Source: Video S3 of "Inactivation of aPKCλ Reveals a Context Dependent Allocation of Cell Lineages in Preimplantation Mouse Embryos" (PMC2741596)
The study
The authors reduce or block the polarity kinase aPKCλ in all or half of the cells of early mouse embryos, using siRNA or a kinase-dead mutant, and examine cell polarity, cell division, cell shape and cell position.

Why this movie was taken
It is the aPKCλ-depleted case; a separate movie shows a control-siRNA embryo. Both blastomeres were injected at the 2-cell stage with siRNA against aPKCλ plus mRNAs for tubulin-GFP (green, microtubules and mitotic spindles) and ezrin-mCherry (red; ezrin is used as a marker of the apical, outward-facing cell cortex). The live embryo was cultured on a spinning-disk confocal microscope and filmed during the 8- to 16-cell stage transition. Single panel, one embryo in view, with parts of neighbours at the edges. The caption gives one acquisition every 30 min; no clock or scale bar is visible in the frames supplied. Confocal z-step 2 µm; whether frames are single planes or projections is not stated.

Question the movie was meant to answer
In an embryo depleted of aPKCλ, where is ezrin found in the cells, and does its distribution change over time, including when cells divide?

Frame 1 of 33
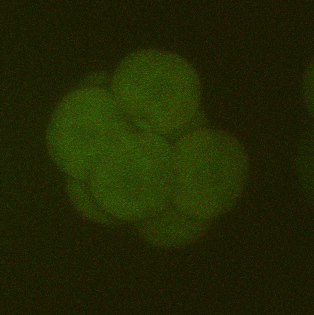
This is a mouse embryo at about the 8-cell stage, when equivalent, round blastomeres normally become polarised. In normal embryos, E-cadherin contacts flatten the cells against one another (compaction), while each cell builds an outward-facing apical domain containing aPKC, Par proteins and ezrin, which links actin to the membrane. At the next division, the spindle's orientation and the inheritance of this domain help determine whether daughters stay outside, toward trophectoderm, or move inside, toward inner cell mass. Both 2-cell blastomeres received aPKCλ siRNA, so every descendant should be depleted, and the test is whether ezrin can still gather and stay at the apical cortex through division.

At present the blastomeres look uncompacted: about seven or eight are discernible, including partly hidden ones, each bulging with its own rounded outline and deep clefts between neighbours. Tubulin-GFP is spread through the cytoplasm with no spindle evident, so the visible cells are probably in interphase. Ezrin-mCherry is faint and diffuse, with no distinct cap on any outward surface. That alone cannot be credited to aPKCλ loss, because early 8-cell blastomeres are normally still round and weakly polarised, and the reporter may be too dim, or still accumulating, to reveal a cortical pool.

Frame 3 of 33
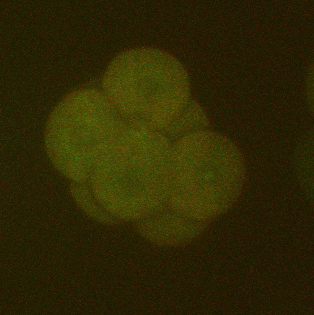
The blastomeres remain in interphase and uncompacted over roughly an hour: they keep their rounded outlines and deep clefts, shifting only slightly against one another, so adhesion has not yet visibly flattened their contacts. Tubulin-GFP still fills the cytoplasm, and a dimmer central area in the outermost blastomere probably marks a nucleus, from which tubulin is excluded while the envelope is intact. No cell shows a spindle. A short tubulin-rich streak between the outermost and central blastomeres, then a small focus near the same place, may be a leftover midbody bridge from the 4- to 8-cell division, though it is close to the noise.

Ezrin-mCherry looks stronger throughout the cells, but the cell-free background rises with it in one step, so this cannot be read as new protein. Its distribution is still mainly cytoplasmic; a hint of ezrin along some outer edges is too weak to call an apical cap. Whether aPKCλ loss is delaying polarity, or the cells are simply early in the cycle, remains open.

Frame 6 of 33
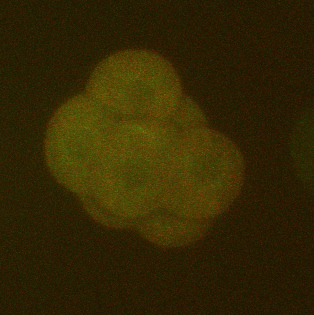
The blastomeres are beginning to compact over about an hour and a half. The outermost cell broadens and settles against its neighbours, the clefts beside it become shallower, and the boundaries around the central cell blur as contacts widen. E-cadherin adhesion and cortical tension drive this in normal embryos, so some of that machinery probably still works after siRNA treatment, although how much aPKCλ remains is unknown. Slight rolling of cells could add to the effect, but the flattening advances gradually at several contacts.

The cells remain in interphase: dim nuclear areas are now clearer in several of them, and there is no spindle. The tubulin-rich streak between the outermost and central cells has persisted, strengthening the case for a bridge left from the previous division.

Ezrin-mCherry rises within cells without a matching rise in background, probably as injected mRNA is translated. It remains largely cytoplasmic, with only a faint fringe on some outer edges and no distinct apical cap.

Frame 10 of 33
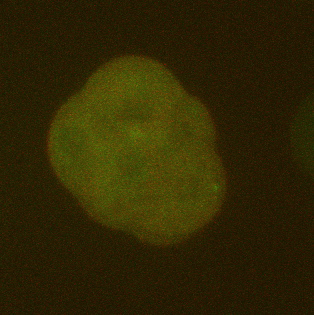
Compaction continues over these two hours. The outermost cell settles into its neighbours, the clefts along the embryo's edge become shallow notches, and the cells merge into one smoother outline with boundaries that are hard to trace. The steady advance at many contacts fits adhesion and cortical tension spreading the contacts, rather than cells merely rolling. This embryo can therefore compact substantially despite aPKCλ siRNA, though the degree of knockdown is not visible here.

The cells remain in interphase, with nuclei still excluding tubulin and no spindle. The outermost cell's nucleus now lies closer to its inner contact, possibly through basal movement, though tilting could do the same. The tubulin streak persists; in other mouse embryos such bridges outlast division and organise interphase microtubules. A new tubulin focus at one cell's outer edge may be another bridge or a microtubule cluster.

Ezrin-mCherry shows a thin outer fringe, slightly clearer on some cells, but remains mostly cytoplasmic without a distinct apical cap, even though compaction is advanced.

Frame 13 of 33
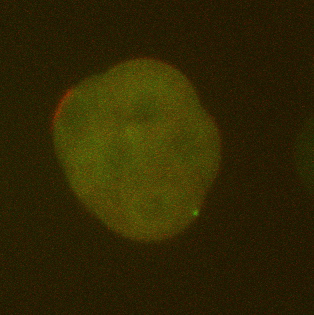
One blastomere is now gathering ezrin into a distinct cap on its outward-facing cortex. Over about an hour and a half, ezrin-mCherry sharpens from a faint fringe into a bright arc covering only part of that cell's free surface, with no comparable arc on its neighbours. In normal embryos this apical pool forms as activated ezrin anchors to membrane and actin. Its appearance here suggests that forming a cap either tolerates low aPKCλ, uses residual kinase or relies on related kinases such as aPKCζ. The embryo also turns slightly, so an existing cap may have partly rolled into the optical plane, and caps on other cells could lie outside it.

Compaction advances further, smoothing most remaining notches. Nuclei still exclude tubulin and no spindle is visible, so this cap appears before division. The peripheral tubulin focus has persisted and travels with its cell, which favours a stable midbody remnant over a passing microtubule cluster.

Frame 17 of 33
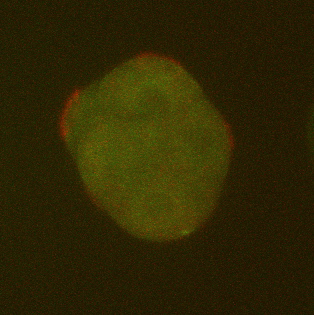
Ezrin is polarising in more of the blastomeres, each on its own outward surface. Over these two hours the first cap thickens and persists, a neighbour builds a broader, weaker arc about an hour in, and a third cell on the opposite flank shows one by the end. Cell contacts remain without obvious ezrin. Repeated appearance around the embryo makes rolling into the optical plane a less likely explanation for all the caps, and suggests that apical recruitment proceeds, asynchronously, despite aPKCλ siRNA. Residual aPKCλ or aPKCζ could still be contributing.

The first capped cell now stands out as a small knob, with ezrin over most of its exposed surface and shallow notches beside it. Local decompaction, early mitotic rounding or uneven cortical tension could each cause this. No spindle is visible, and the upper cell's nucleus still excludes tubulin, so division has not evidently begun. The putative midbody remnant slides along the surface and dims.

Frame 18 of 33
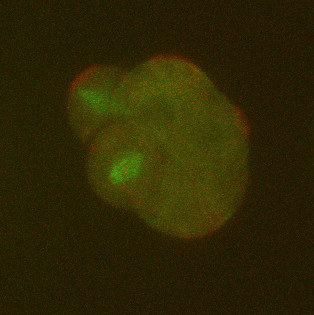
Two blastomeres have entered mitosis within this half hour, starting the 8- to 16-cell transition. Tubulin-GFP has left their now dimmer cytoplasm and concentrated in spindles. The cell below the first capped cell holds a compact, barrel-shaped spindle, probably at metaphase. The capped cell's is longer and more diffuse, consistent with anaphase or a tilted view; no furrow is evident. Both cells round up and reopen clefts with their neighbours, probably through cortical stiffening and weaker adhesion, so the earlier knob was plausibly early mitotic rounding.

The capped cell keeps its ezrin cap, though weaker and covering less of its enlarged free surface. Its spindle points inward from near the cap's edge, an orientation that could segregate ezrin unequally, but the cleavage plane is not yet visible. The other dividing cell shows no distinct cap here. The caps on the two other cells persist without visible spindles, so aPKCλ-depleted cells enter division asynchronously and can retain polarised ezrin into mitosis.

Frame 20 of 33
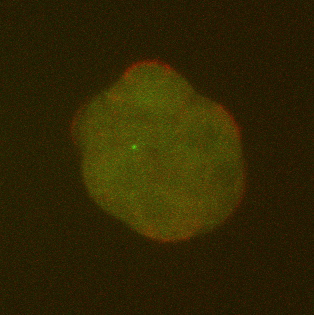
Both mitotic cells have left M phase. Within half an hour their spindles disassemble and tubulin-GFP returns to the cytoplasm. A small round cell stands apart where the first capped cell was, probably its outer daughter, which supports the anaphase reading and an inward-directed division. In the second cell, a compact tubulin focus appears near the spindle's former inner end and sharpens, as expected of a midbody bridge. One daughter may therefore lie deeper, but the boundaries are too faint to prove it.

The outer daughter first carries only a weak ezrin rim, then settles against its neighbours with a faint outward arc. Its cap may have dispersed or been diluted during division, though a shift in focal plane could also weaken it. The clefts close by the hour's end as adhesion is restored.

The undivided upper cell now narrows into a knob with a stronger cap, possibly rounding before its own mitosis. Ezrin persists on the flank cell, and the lowest cell, which had only a faint fringe an hour earlier, gathers a broad outward cap of its own. Cap formation is therefore still under way in some cells while their neighbours have already divided.

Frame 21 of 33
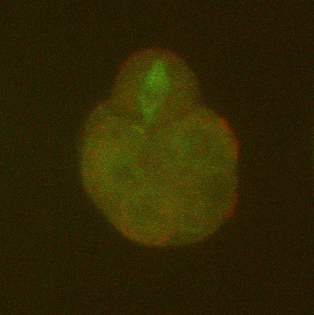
The upper blastomere has entered mitosis within this half hour, confirming that its knob was pre-mitotic rounding. Its cytoplasm has lost tubulin-GFP to a long spindle tapered at both ends, and the cell has swelled out of the embryo, reopening clefts with its neighbours. No furrow is visible, so it is probably in metaphase or early anaphase.

The spindle runs nearly perpendicular to the outer surface, from beneath the ezrin-bearing cortex toward the inner contact. If kept, this orientation should yield an outer daughter inheriting most of the apical cortex and a deeper one.

Ezrin on this cell fades from a strong cap to a thin rim spread over the rounded surface. The interphase flank cell keeps its sharp cap, so general bleaching is unlikely; cortical dilution or mitotic release of ezrin would fit, though a focal shift could contribute. Mitotic weakening also occurs in normal embryos, so it cannot by itself be credited to aPKCλ loss.

The earlier midbody focus gives way to a faint streak nearby, possibly the same bridge tilted or moved.

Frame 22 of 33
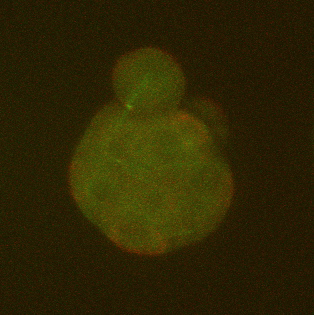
The upper blastomere has divided within this half hour. Its spindle is gone, and tubulin-GFP has returned to the cytoplasm of a smaller, round outer daughter. A bright tubulin focus at this cell's inner contact, with microtubule bundles running from both sides, is probably the midbody bridge to a sister in the main cell mass. The inward-pointing spindle therefore kept its general direction, though the sister's borders are too faint to show whether it is fully enclosed.

The outer daughter carries only a thin, weak ezrin rim, so the strong pre-mitotic cap has not re-formed. It remains round with deep clefts, as expected before adhesion recovers.

The flank cell's sharp cap is gone. In its place are a bulging cell with a patch of ezrin and a dim, round profile with a faint outer ezrin rim. The flank cell may be rounding or dividing with its spindle out of plane, but cell movement or a focal shift could explain this too. The lowest cell keeps its ezrin cap, so the losses elsewhere are local.

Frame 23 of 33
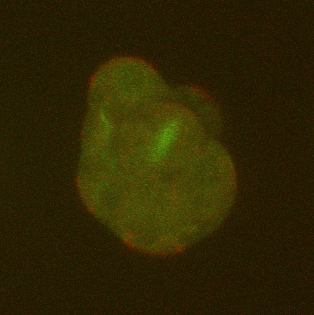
The bulging flank blastomere is now in mitosis, which supports the earlier suggestion that it was rounding to divide. Within half an hour, tubulin-GFP concentrates there into a long spindle, probably in metaphase or early anaphase, with no furrow visible. The spindle runs obliquely inward from beneath the outer cortex, so its daughters could inherit unequal shares of that surface. The ezrin patch on this cell fades to almost nothing, a third case of weak cortical ezrin around mitosis, although the focal plane may also have shifted.

The newly divided upper daughter settles onto the embryo, and its deep clefts close as adhesion probably recovers. Ezrin is returning to its outward surface as a clearer arc, suggesting that apical recruitment can restart soon after division despite aPKCλ siRNA. The midbody focus gives way to a longer tubulin streak nearby, probably bridge microtubules seen from another angle.

The dim neighbouring cell also has a sharper outer ezrin arc, and the lowest cell keeps its cap.

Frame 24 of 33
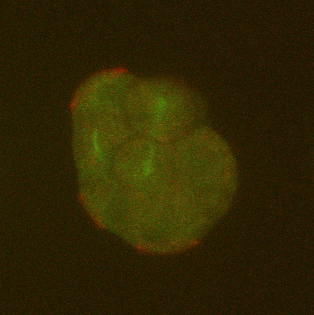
The flank blastomere is splitting into an outer and a deeper daughter. Within half an hour its single spindle has separated into two tubulin-GFP masses spaced further apart, with a dim, curved boundary between them, as expected of late anaphase or telophase with the furrow well advanced. The division axis still points inward: one daughter bulges at the surface, while its sister lies among the other cells, though one optical view cannot show whether it is fully enclosed. This is the clearest inward division so far, so aPKCλ siRNA does not prevent this orientation here.

The outer daughter shows almost no ezrin on its exposed cortex, in keeping with the weak ezrin around earlier mitoses. The neighbouring ezrin arc is no longer visible, perhaps hidden as this daughter moves over it.

The upper daughter, by contrast, flattens further onto the embryo, and ezrin strengthens on its outer surface, especially near the cap's margins, supporting recovery after division. A second lower cell, beside the lowest one, now carries its own short, sharp cap where only a soft arc had shown, so apical ezrin is consolidating in interphase cells as well. The upper daughter's tubulin streak persists, probably a bridge to its sister.

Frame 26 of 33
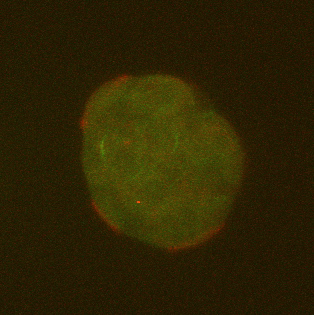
The flank blastomere has left mitosis, and its daughters now appear joined by a midbody bridge. Within the first half hour its two tubulin-GFP masses disperse into the cytoplasm, leaving a thin streak where the boundary between the daughters had been, as expected when the central spindle is compacted by the furrow. The streak then thins, while the upper daughter's bridge-like streak bends, straightens and persists.

The flank's outer daughter flattens onto the embryo in that same half hour, probably as adhesion recovers and cortical tension falls. One cleft beside it then deepens again, so contacts are still being adjusted or the embryo has turned slightly.

Ezrin recovery is uneven. The upper daughter keeps a restored apical domain, strongest at its margins, whereas the flank daughter, less than an hour after division, has only a faint, partial outer rim. The two lower caps persist, so ezrin polarity remains stable in those cells despite aPKCλ siRNA.

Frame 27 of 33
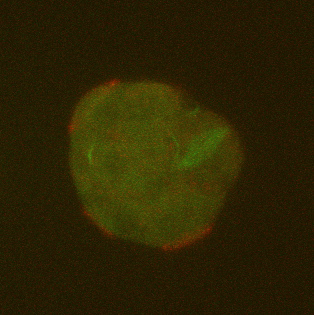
Another blastomere has entered mitosis, on the flank beside the deep cleft. Within this half hour its cytoplasm loses tubulin-GFP to a long, tapered spindle, probably in metaphase or early anaphase, as no furrow shows. The first spindles appeared about 4.5 hours earlier, too recently for their daughters to divide again, so this is probably a late 8-cell blastomere. The cleft that deepened beside it half an hour ago may therefore have been pre-mitotic rounding rather than contact adjustment, although it is now shallower again.

The spindle runs obliquely inward from beneath the outer cortex, about 25° from the embryo's radius in this view. All five spindles seen so far point inward within about 30°, which could favour unequal sharing of the outer cortex, although tilt out of the plane is not measured. This cell had only a faint ezrin rim before the spindle appeared and has little now, so no strong cap was seen to be lost.

Ezrin persists on the two lower caps and the upper daughter's margins. Both bridge-like streaks remain, and a small tubulin streak appears near the cleft, perhaps another midbody remnant.

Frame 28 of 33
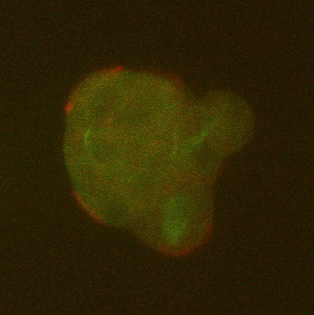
The late flank blastomere has divided within this half hour while the lower blastomere with the broad ezrin cap has entered mitosis. In the flank cell, the spindle has narrowed to a tubulin-GFP streak running from a round outer daughter into the embryo, as expected when the furrow compacts the central spindle into a midbody bridge. The inward axis was therefore kept, though the sister's borders are unclear. The outer daughter bulges out with almost no cortical ezrin, consistent with this cell's weak rim before division.

The lower cell rounds up, reopening clefts, and gathers tubulin into a hazy spindle, probably metaphase or a tilted view, pointing inward from beneath the cap. Its ezrin remains on the outer cortex but changes from a sharp arc to a weaker, broader rim. The other lower cap and the upper daughter's margins stay bright, so this change is local and fits mitotic spreading or partial release, with some apical ezrin surviving despite aPKCλ siRNA.

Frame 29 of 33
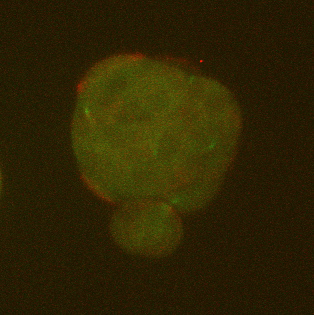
The lower blastomere has apparently divided within this half hour, and cytokinesis is finishing. Its hazy spindle is gone, and a small round daughter hangs from the embryo, with a tubulin-GFP focus at its contact that is probably a midbody. This daughter sits to one side of the old spindle axis, and the cell across the focus still bulges at the surface. The sister may therefore keep some outer cortex, so the inward axis seen earlier does not prove an inner cell was made.

The parent's broad ezrin rim is reduced to a very weak outline on the round daughter, with a faint patch near the putative midbody, possibly ezrin at the closing furrow. Dilution, release or a changed focal plane could explain the loss.

The late flank daughter has flattened and its deep cleft has closed, as adhesion probably recovers, while its bridge shortens to a small focus. It still lacks a clear ezrin cap. The other lower cap and the upper daughter's margins persist, so ezrin loss remains local to recently divided cells.

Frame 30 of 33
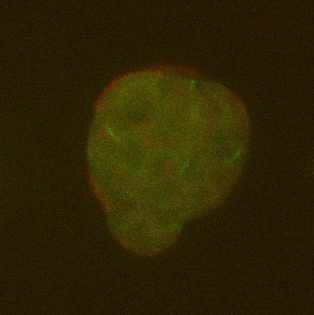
The newest daughter is rejoining the compacted embryo: within half an hour the lower round cell changes from a sphere on a narrow contact to a broad-based bulge, with one cleft almost gone and the other still notched. That speed matches the earlier daughters and probably reflects renewed E-cadherin adhesion and falling cortical tension after mitosis. Adhesion recovery therefore keeps working here despite aPKCλ siRNA.

This daughter shows a faint ezrin rim on its outermost surface, a possible start of apical recovery, but still far weaker than its parent's cap. The upper daughter's ezrin now forms a more even, softer arc, with less emphasis at the margins, and the remaining lower cap looks thinner. The embryo has shifted and probably tilted, so neither change proves ezrin loss.

No spindle is visible, so the visible cells are probably in interphase. Several bridge-like tubulin streaks persist, some longer, probably seen from a new angle, while the focus beside the newest daughter is no longer distinct.

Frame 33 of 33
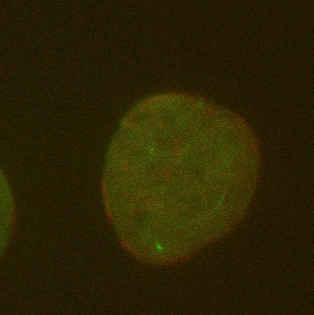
The embryo has recompacted into a smooth, nearly oval mass over the last hour and a half, with its visible cells in interphase and no new spindle. The lowest daughter flattens most in the first half hour, then its remaining notch fades more slowly, as expected if adhesion spreads the contact while post-mitotic cortical tension falls.

This daughter also builds a clearer ezrin arc on its outward surface, and the opposite flank shows a broad, soft rim. Apical recruitment therefore restarts after division despite aPKCλ siRNA, though these domains remain weaker than the strongest pre-mitotic caps. The lower cell that was not seen to divide sharpens its cap again, so its earlier thinning was probably a tilt of the embryo. The upper daughter's arc fades as the embryo shifts, so ezrin loss and a changed optical plane cannot be separated.

A bright tubulin focus reappears inside the lowest daughter and persists, so the earlier midbody was probably out of plane rather than gone. Across the movie, ezrin weakens around division and returns unevenly. The control-siRNA embryo also shows weak cortical ezrin on newly divided outer cells, so that weakening alone is not a sign of aPKCλ loss; its outer rim afterwards is broader and stronger than here, a possible effect that one embryo of each kind cannot prove.

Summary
Mouse blastomeres normally compact through adhesion and cortical tension, polarise outward, then divide, sharing the apical cortex between daughters. Here the round, interphase blastomeres compacted between about 1.5 and 5 h despite aPKCλ siRNA, while ezrin stayed mainly cytoplasmic. An ezrin cap was distinct by 6 h, two more cells had outward arcs by 8 h, and two lower cells gained caps between about 9 and 11.5 h. Mitoses were asynchronous: two cells carried spindles at 8.5 h, and single cells at 10, 11, 13 and 13.5 h. Dividing cells rounded up and reopened clefts, then daughters flattened back within about 0.5–1 h, probably as cortical tension fell and adhesion recovered. Ezrin weakened or spread in the capped cells that divided, while interphase neighbours mostly kept their caps. It returned as a clear arc in the upper daughter by 11 h, whose margins by 13.5–14 h were about as bright as the best pre-mitotic caps, but faintly or late in others. By 16 h the embryo was smooth and recompacted, with softer outer ezrin, one sharp lower cap and no visible spindle.

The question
The movie answers in part. Ezrin begins mainly cytoplasmic (frame 1), then concentrates on the outward cortex of some blastomeres (frames 13, 17, 20 and 24), without obvious enrichment at contacts. Around mitosis it weakens or spreads (frames 18, 21, 23, 28), and new outer daughters carry little (frames 22, 24, 29). Recovery is uneven: strong in the upper daughter (frames 23–29), weaker in the lowest by frame 33. The control-siRNA embryo also has weak cortical ezrin on newly divided outer cells, so that weakening is not specific to this treatment. Its ezrin, however, lines the outer surface more continuously, enriched along roughly a quarter to a third of the outline just before the divisions and again after them, against about a tenth to a fifth here, and returns within about 1–2 h of its last divisions in view. Patchier, less complete apical ezrin is therefore the likeliest effect. Knockdown level, optical plane, incomplete sister tracking and a single embryo of each kind prevent firm attribution. Elsewhere, knocking down Par6b left apical phospho-ERM largely intact at the 16-cell stage (PMC11520972), in line with caps that can form without full Par–aPKC function.

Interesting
1. Ezrin concentrates at the two margins of the upper daughter's outer surface (frames 24–29), up to nearly twice the level at its centre. An optical slice through a ring would look like this, so the apical border may recruit ezrin or actin preferentially. The control also has long-lived bright spots beside cell contacts, so this need not come from aPKCλ loss. Confidence is moderate for the pattern, low for a ring. Three-dimensional imaging with F-actin and myosin could test it.

2. All six visible spindles point inward, within about 30° of the embryo's radius in this view, whereas the control shows inward spindles and at least two lying nearly along the surface. Dominant-negative aPKC doubled asymmetric divisions in another study (44% against 22%; PMC4111899), so reduced aPKCλ may favour inward divisions. But unmanipulated embryos show widely scattered spindle angles (PMC2781390), tilt out of the plane is unmeasured, and frame 29 shows that an inward axis need not make an inner cell. Confidence in a bias is low to moderate. Three-dimensional spindle angles and lineage tracing against controls would test it.

3. Tubulin-rich streaks, probably midbody bridges, outlast division by hours and bend as cells move (frames 22–33). Similar foci and streaks persist in the control, so they look like normal behaviour, perhaps organising interphase microtubules between sisters. Confidence is moderate for bridges, low for function. Midbody and CAMSAP3 staining, then laser cutting, could test this.

